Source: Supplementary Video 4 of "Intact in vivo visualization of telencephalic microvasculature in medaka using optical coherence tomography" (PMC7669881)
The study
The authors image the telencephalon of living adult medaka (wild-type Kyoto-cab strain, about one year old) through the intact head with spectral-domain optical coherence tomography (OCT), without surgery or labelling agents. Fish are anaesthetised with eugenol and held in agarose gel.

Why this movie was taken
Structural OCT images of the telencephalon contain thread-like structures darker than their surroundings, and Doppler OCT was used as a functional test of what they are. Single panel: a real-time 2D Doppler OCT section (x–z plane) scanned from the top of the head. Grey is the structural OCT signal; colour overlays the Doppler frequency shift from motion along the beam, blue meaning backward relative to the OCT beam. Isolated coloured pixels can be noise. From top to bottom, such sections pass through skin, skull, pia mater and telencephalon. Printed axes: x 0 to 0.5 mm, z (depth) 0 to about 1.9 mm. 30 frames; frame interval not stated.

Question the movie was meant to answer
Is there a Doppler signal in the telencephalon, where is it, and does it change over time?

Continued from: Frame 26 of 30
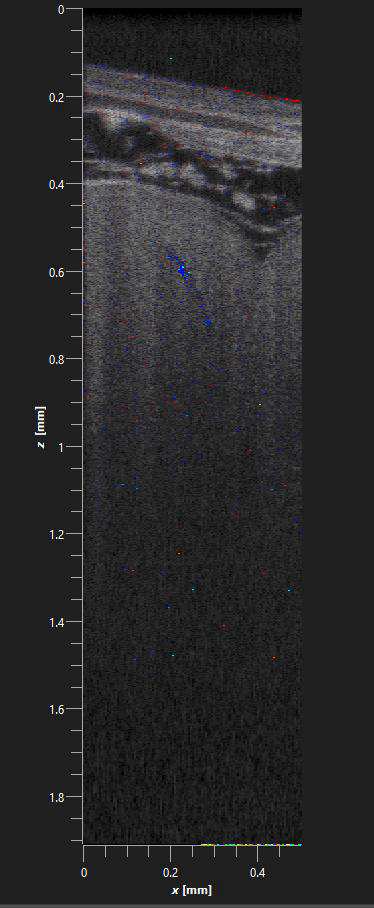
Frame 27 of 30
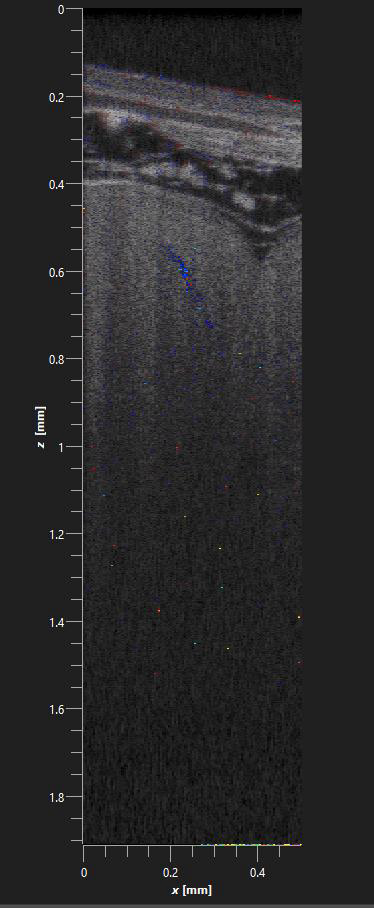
Blood still moves backward relative to the beam through the same vessel, and the middle stretch again carries detectable flow while the deep segment stays active. The backward signal now runs from about 0.54 to 0.66 mm, closing much of the gap seen in frame 26, and the compact patch near 0.72 mm persists, slightly dimmer. With both parts detectable at once, the middle and deep stretches need not alternate, so independent fluctuations in red-cell content, speed or signal explain the earlier exchanges better than one cell cluster travelling between them.

The very pale pixels near 0.60 mm have given way to moderately pale ones at about 0.59 to 0.61 mm. An opposite-sign pixel beside the path near 0.63 mm and a pale spot near 0.68 mm lie at depths where large shifts recurred before, which fits local vessel course or width favouring faster axial flow. Similar pixels dot tissue away from the vessel, so noise remains possible. The pia stays still, and no rhythm emerges.

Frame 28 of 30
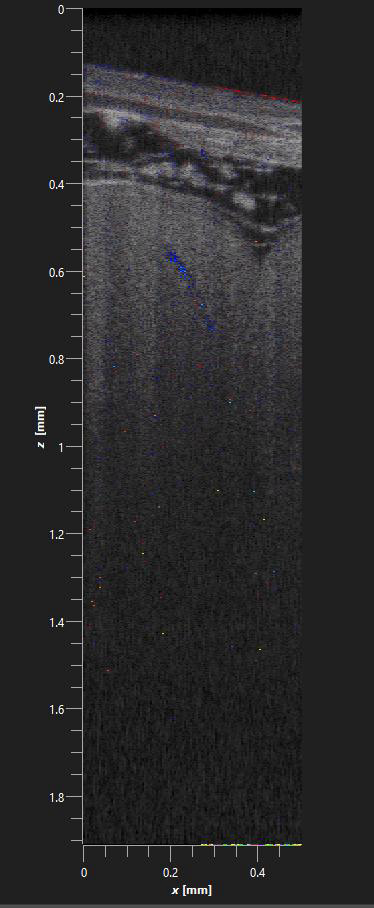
Blood still flows through the same vessel with a mainly backward axial component, and the shallowest stretch now carries more detectable motion. The weak signal at about 0.56 to 0.58 mm in frame 27 has become a compact patch, continuous with the segment down to about 0.63 mm, while the stretch just below has thinned. The deep segment remains active at 0.71 to 0.74 mm, so the shallow gain is not mirrored by a loss at depth, again favouring local fluctuations in red-cell content, speed or signal.

A pale spot near 0.68 mm persists from frame 27, now smaller and beside faint opposite-sign signal. That fits vessel course or width favouring larger shifts there, though noise is possible.

A forward-sign spot has appeared in the groove near the pia. It lies about 0.04 mm from the one in frame 6 and 0.03 mm above the one in frame 25, so these are not repeated signals from one fixed point on a surface vessel, and noise in the weakly scattering groove is the likelier source. No rhythm emerges.

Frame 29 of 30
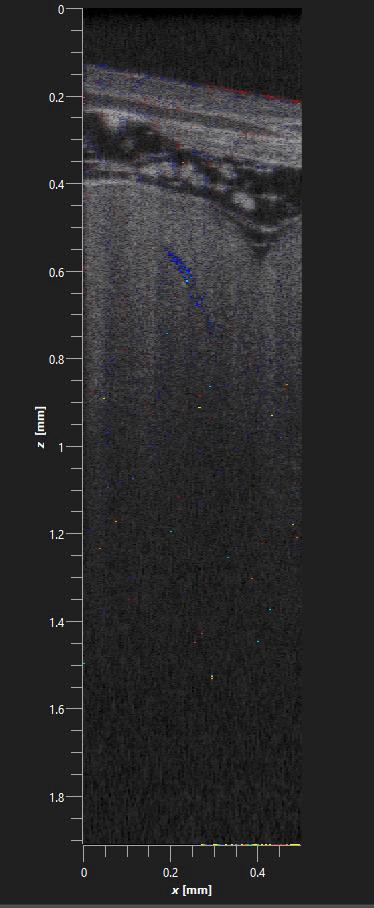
Blood still flows backward relative to the beam through the same vessel, with detectable motion again weighted toward its shallow and middle parts. The backward signal now forms a nearly unbroken line from about 0.54 to 0.63 mm, and a patch has filled in at 0.65 to 0.68 mm where frame 28 had little but a pale spot. The deep segment has meanwhile faded to a weak trace near 0.72 mm. It has recovered from similar fading several times, so fewer detectable red cells, slower axial flow or weaker signal remain likelier than closure.

The largest apparent shift now lies near 0.62 mm, where a very pale pixel adjoins faint mixed-sign signal. That fits brief phase wrapping, but bright isolated pixels in deeper tissue keep noise possible. The pale spot at 0.68 mm has given way to ordinary backward signal, so any influence of local vessel shape there is not constant.

The forward-sign spot in the groove has vanished again, leaving a surface vessel unproven. The pia stays still, and no rhythm emerges.

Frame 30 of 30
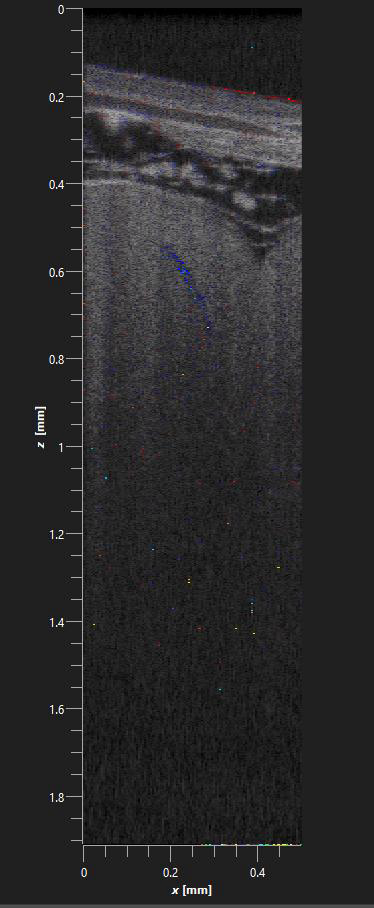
Blood still flows backward relative to the beam through the same vessel, and nearly its whole known course is detectable again. The line runs from about 0.54 to 0.73 mm, as the trace in the deep segment has become a thin thread joined to the middle patch. This further recovery fits a channel that stays open while red-cell content, axial speed or signal strength fluctuates.

Pale backward pixels are back near 0.60 mm, their most frequent site, consistent with vessel course or width favouring larger axial shifts there. A very bright, probably opposite-sign pixel at the thread's lower end could be phase wrapping, but similar pixels in deep tissue and one above the skin make noise as likely.

Over the movie, one intraparenchymal vessel carried flow of consistent sign while the pia stayed still. Individual patches came and went, but the backward signal summed along the vessel varied by only about 8% between frames, with no trend or rhythm. That is what steady perfusion through an open vessel would give, with much of the patchiness probably set near the detection limit. Its identity as artery or vein was not established.

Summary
In teleosts, the heart sends blood through the gills and on to the brain, where small vessels supply and drain the neural tissue. Here, one narrow vessel inside one hemisphere of the medaka telencephalon, close to the midline fissure, carried moving scatterers, most likely nucleated red cells, throughout frames 1–30. Its Doppler signal began about 0.15 mm below the pia and followed a gently curving path about 10–15 µm wide, from roughly 0.54 to 0.74 mm depth, sloping toward the midline.

The shift stayed mainly backward relative to the beam. Tissue on either side carried almost no such signal, and the pia and groove held still, so local flow explains it better than whole-brain movement. The shallow stretch at 0.56–0.62 mm was the most dependable. The deep segment faded and returned repeatedly: weak in frame 10, back in 11, strong in 17, faint in 25, clear in 26, faint in 29 and a thin thread in 30. These changes were local and unordered, whereas the signal summed along the vessel varied by only about 8% between frames. An open, steadily perfused channel seen near the detection limit would behave this way. Elapsed times are unknown because the frame interval is not given.

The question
A Doppler signal is present in the telencephalon, confined mainly to one oblique line within the parenchyma; frames 1, 6, 17, 25 and 30 show the same path, while isolated noise pixels move elsewhere. Over time it shows no sustained change: position and sign are fixed, and the summed signal has no trend and no rhythm. A regular swing of about 20% would have stood out, unless the frame interval hid it; adult medaka hearts beat about 140 times a minute at 25°C [PMC9803310], so slow sampling could alias a pulse. The summed signal is also not a velocity, so steady detection does not exclude modest changes in speed. Averaged over the movie, the weakly coloured parts of the path at about 0.63–0.67 and 0.71–0.75 mm are some 10% darker than tissue beside them. This agrees with flow inside a dark thread, but the overlay hides the structure where flow is strongest, and one vessel cannot show that every such thread carries blood.

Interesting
First, flow keeps one axial sign. If backward means against the beam's travel, blood rises toward the brain surface, perhaps in a draining vein; in mouse brain, ascending penetrating flow is read as venous [PMC5146972]. Vessels entering a fish telencephalon from below could instead be ascending arteries. I am confident of the sign, but not of the vessel type. A flow phantom would calibrate direction, and three-dimensional tracing in fish with labelled endothelium would identify the vessel.

Second, the shallow stretch gives the steadier signal although the vessel turns from about 34° to about 10° from the beam with depth, which should raise the shift by nearly 20% at equal speed. Blood may move faster or carry more cells above, perhaps after a tributary joins; light loss is equally plausible. Confidence is low. Angle-corrected velocity and vessel width from volumetric scans would test this.

Third, opposite-sign pixels are far denser on the vessel than in tissue at the same depths, about 30-fold even in its weaker deep half, and do not follow the amount of noise elsewhere in the frame. Phase wrapping by fast cells, or unstable phase among moving cells, therefore explains most of them better than frame-wide noise; image compression may add some beside the strongest signal. Confidence is moderate. Rapid repeated scans at one spot, with a simultaneous ECG and a no-flow control, would separate cell passage, heartbeat and noise.

